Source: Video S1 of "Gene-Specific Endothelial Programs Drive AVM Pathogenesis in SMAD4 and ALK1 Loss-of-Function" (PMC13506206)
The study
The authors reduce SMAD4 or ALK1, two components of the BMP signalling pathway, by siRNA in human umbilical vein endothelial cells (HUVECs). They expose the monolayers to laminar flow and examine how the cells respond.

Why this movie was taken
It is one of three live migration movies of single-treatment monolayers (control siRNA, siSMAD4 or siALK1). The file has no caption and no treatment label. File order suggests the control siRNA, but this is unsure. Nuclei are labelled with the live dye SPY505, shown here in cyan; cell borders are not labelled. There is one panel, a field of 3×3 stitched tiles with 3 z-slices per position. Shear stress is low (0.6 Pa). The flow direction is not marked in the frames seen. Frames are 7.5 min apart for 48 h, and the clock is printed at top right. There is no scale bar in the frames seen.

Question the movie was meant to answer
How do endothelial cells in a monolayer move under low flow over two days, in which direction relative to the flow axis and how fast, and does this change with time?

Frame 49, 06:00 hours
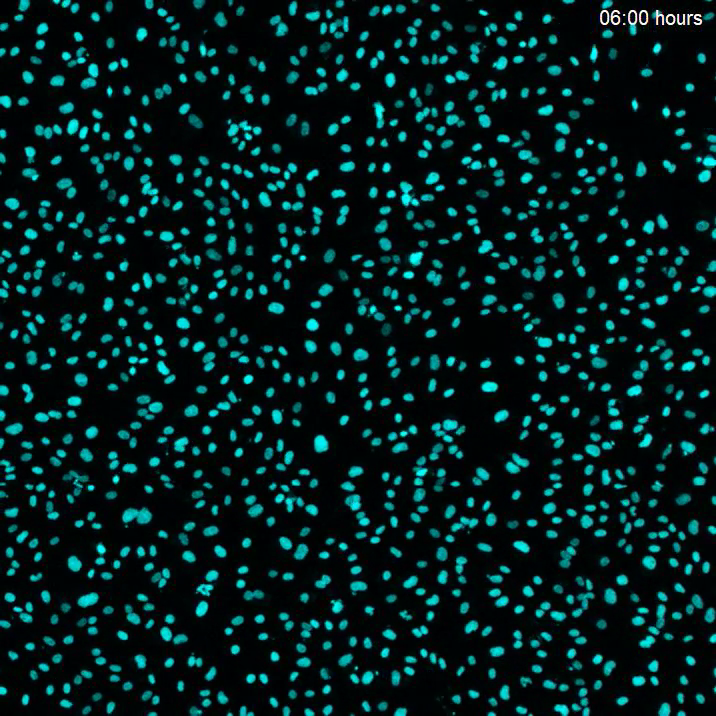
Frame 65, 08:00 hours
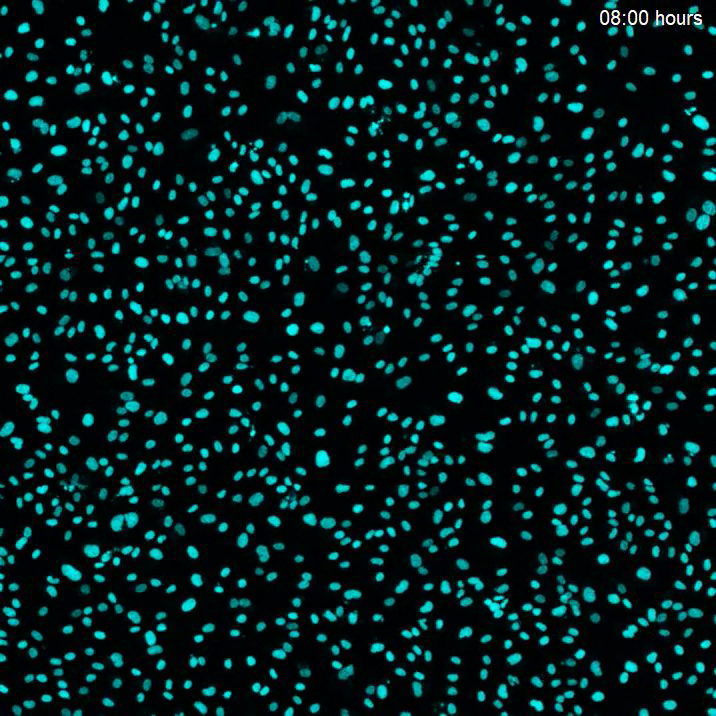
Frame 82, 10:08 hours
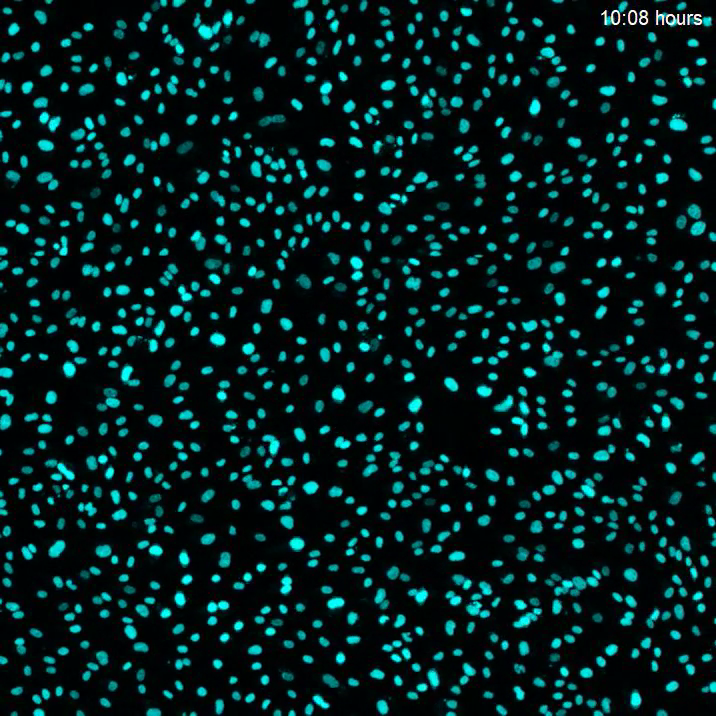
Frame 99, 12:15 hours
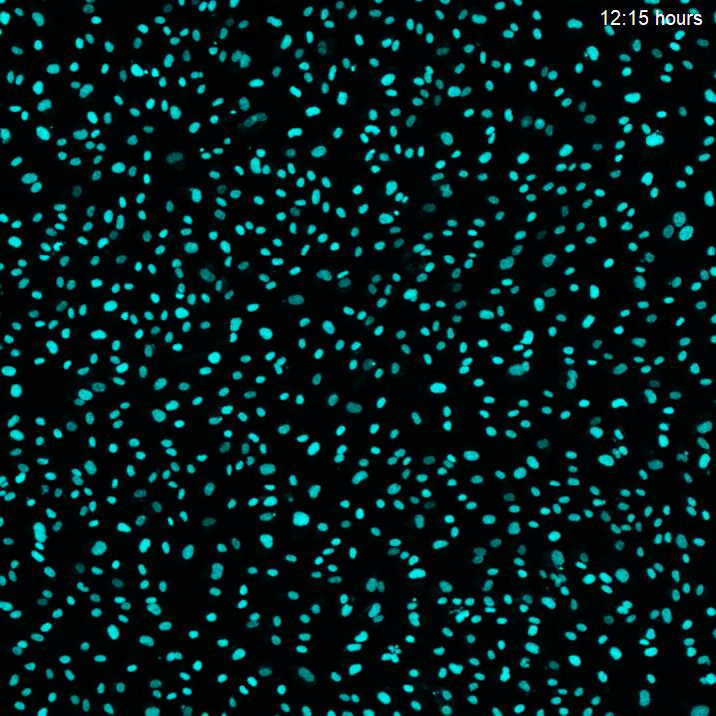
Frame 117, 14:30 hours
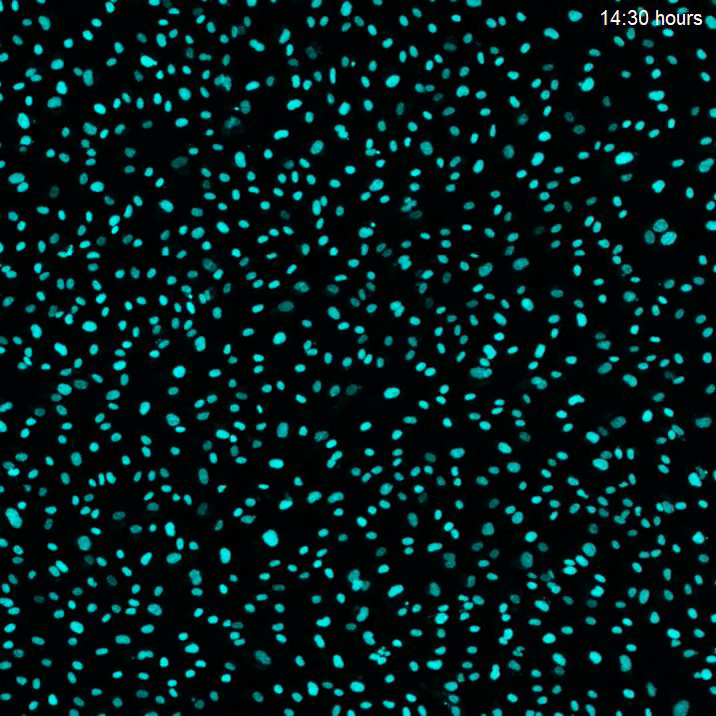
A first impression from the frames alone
Repeated synchronous nuclear brightening and loss of scattered, non-adjacent cells. Seen: at 05:15, 10:08, 20:53, 37:00 and 47:23, about 12 to 32 scattered nuclei brighten within one 7.5-min interval while hundreds of neighbours do not, and most are gone within two hours. The giant cell's nuclei flare at 20:53 and are absent at 21:53. Inference: a field-wide trigger reveals a subset of cells already close to failure. Scattered victims fit a shared insult acting on unequal vulnerability better than a death signal spreading between neighbours. SPY505 brightening could mean membrane failure or chromatin condensation. The notes record nothing similar in the two other movies, so a chamber-specific disturbance is likely.

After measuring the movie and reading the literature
Bursts of cell death, probably from flow disturbance
At three clear moments in one of three comparable movies, about 15 to 36 vessel-lining cells lit up within one 7.5-minute frame and nearly all were lost soon after; a disturbance of the flow chamber, possibly air bubbles, is the likeliest cause but was not tested.

The cause was not tested, and one check of my preferred cause came out against it; what is firm is the event itself. At frames 43, 82 and 168, 18, 25 and 15 tracked nuclei brighten within one 7.5-minute interval, against about 0.1 in ordinary intervals. With a looser cut the counts are 30, 36 and 16, and 76 of these 82 nuclei are no longer tracked 20 frames later. Some tracks break for technical reasons, but 82-88% of unflashed nuclei pass the same two-hour test, and pictures show the flashed ones disappearing. The giant cell flashes at 168 and is haze by 174. Of the five events claimed, 380 is weak and 297 barely exceeds background.

The reader's word "scattered" needs narrowing. At 43 and 82 victims are closer together than chance, with 17 of 30 in one patch at 43; at 168 they are not. Disappearance is also synchronous: 45 of 82 flashed tracks end in four intervals, at 49, 83, 91 and 170. The same detectors find no comparable event in the two sibling nuclear movies, although saturation weakens the flash test in one.

These facts favour an insult to this chamber. A ring about 400 pixels wide moves right across the field at frames 119-122, opposite to the cells' drift, and may be an air bubble. But a clear ring accompanies none of the five flash events, it caused almost no flashes itself, and the 24 nuclei lost at frame 129 are not concentrated along its band (17, about 15 expected by area; positions). It might even be an optical effect. I therefore put bubbles at about 55% and other flow or pressure faults at about 30%.

The idea that the insult reveals cells already near failure is not supported in the three strong events, where victims differ little in nuclear size; the few late victims are larger. How the cells die is unknown without a membrane or caspase reporter.

The passages of the paper read do not mention this, but its Discussion was not read and no figure files were available. The nearest paper opened shows that bubble contact harms HUVECs and cites earlier evidence of death, so a bubble cause would not be new biology. The practical point is that this movie, which by its drift looks more like siSMAD4 than control, contains bursts of cell loss that tracking analyses should flag.

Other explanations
1) Flow stop/restart, pressure pulse or loose debris without a bubble (about 30%): explains synchronous death, wash-off and the material that appears at 169 and leaves at 170; does not explain the ring; no whole-frame shift at events. 2) Vulnerability intrinsic to some cells, or knockdown-dependent, as the main cause (about 6%): against, patches in 2 of 3 strong events and little size or prior-brightness difference; for, larger victims at 297 and 380 (6 and 7 cells) and the flashing giant cell. Not excluded as a modifier. 3) Phototoxicity or acidification (about 4%): expected gradual, tile-shaped or shared by siblings. 4) Death spreading between neighbours (about 2%): victims start in the same interval and distant places. 5) Focus, exposure, stitching or codec artefact (about 2%): neighbours unchanged and nuclei lost for good, though 168-169 has a field-wide rise. 6) Mitosis (about 1%): interphase shapes, tracks end.

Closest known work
PMC3473031 (opened, selected passages): 50-150 um air bubbles touching HUVECs cause calcium rise and loss of mitochondrial membrane potential; it cites earlier work that bubble contact causes endothelial injury and death, reduced by albumin or surfactant. Same: cell type, candidate insult. Different: deliberate bubbles whose contact is known. Not opened, openings seen only: PMC7712398 (air/liquid interface moved over cell monolayers in a parallel-plate flow chamber), PMC6632054 and PMC7650622 (bubbles as a hazard in perfused culture), PMC6850936 (bubble-treated HUVECs). Left as new: only the record of repeated flash-then-loss bursts in one unattended movie, with cause unproven.

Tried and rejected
Whole-field gain or exposure step: rejected at 43 and 82, not clean at 168-169. Stage jump: 0 px shift at events. Codec refresh: background dips at 61, 91, 151, 181 and 241; the loss at 91 coincides with one, so it is less secure, though whole bright nuclei are missing in the difference image; 43, 49, 82, 83, 129, 168 and 170 do not coincide. Pump period: onset gaps 39, 86, 129, 83 are roughly multiples of 42 but too few and inexact. Ring path as predictor of losses at 129: not supported (17 of 24, about 15.4 expected from area; counted from the positions). First segmentation run gave no output and was repeated.

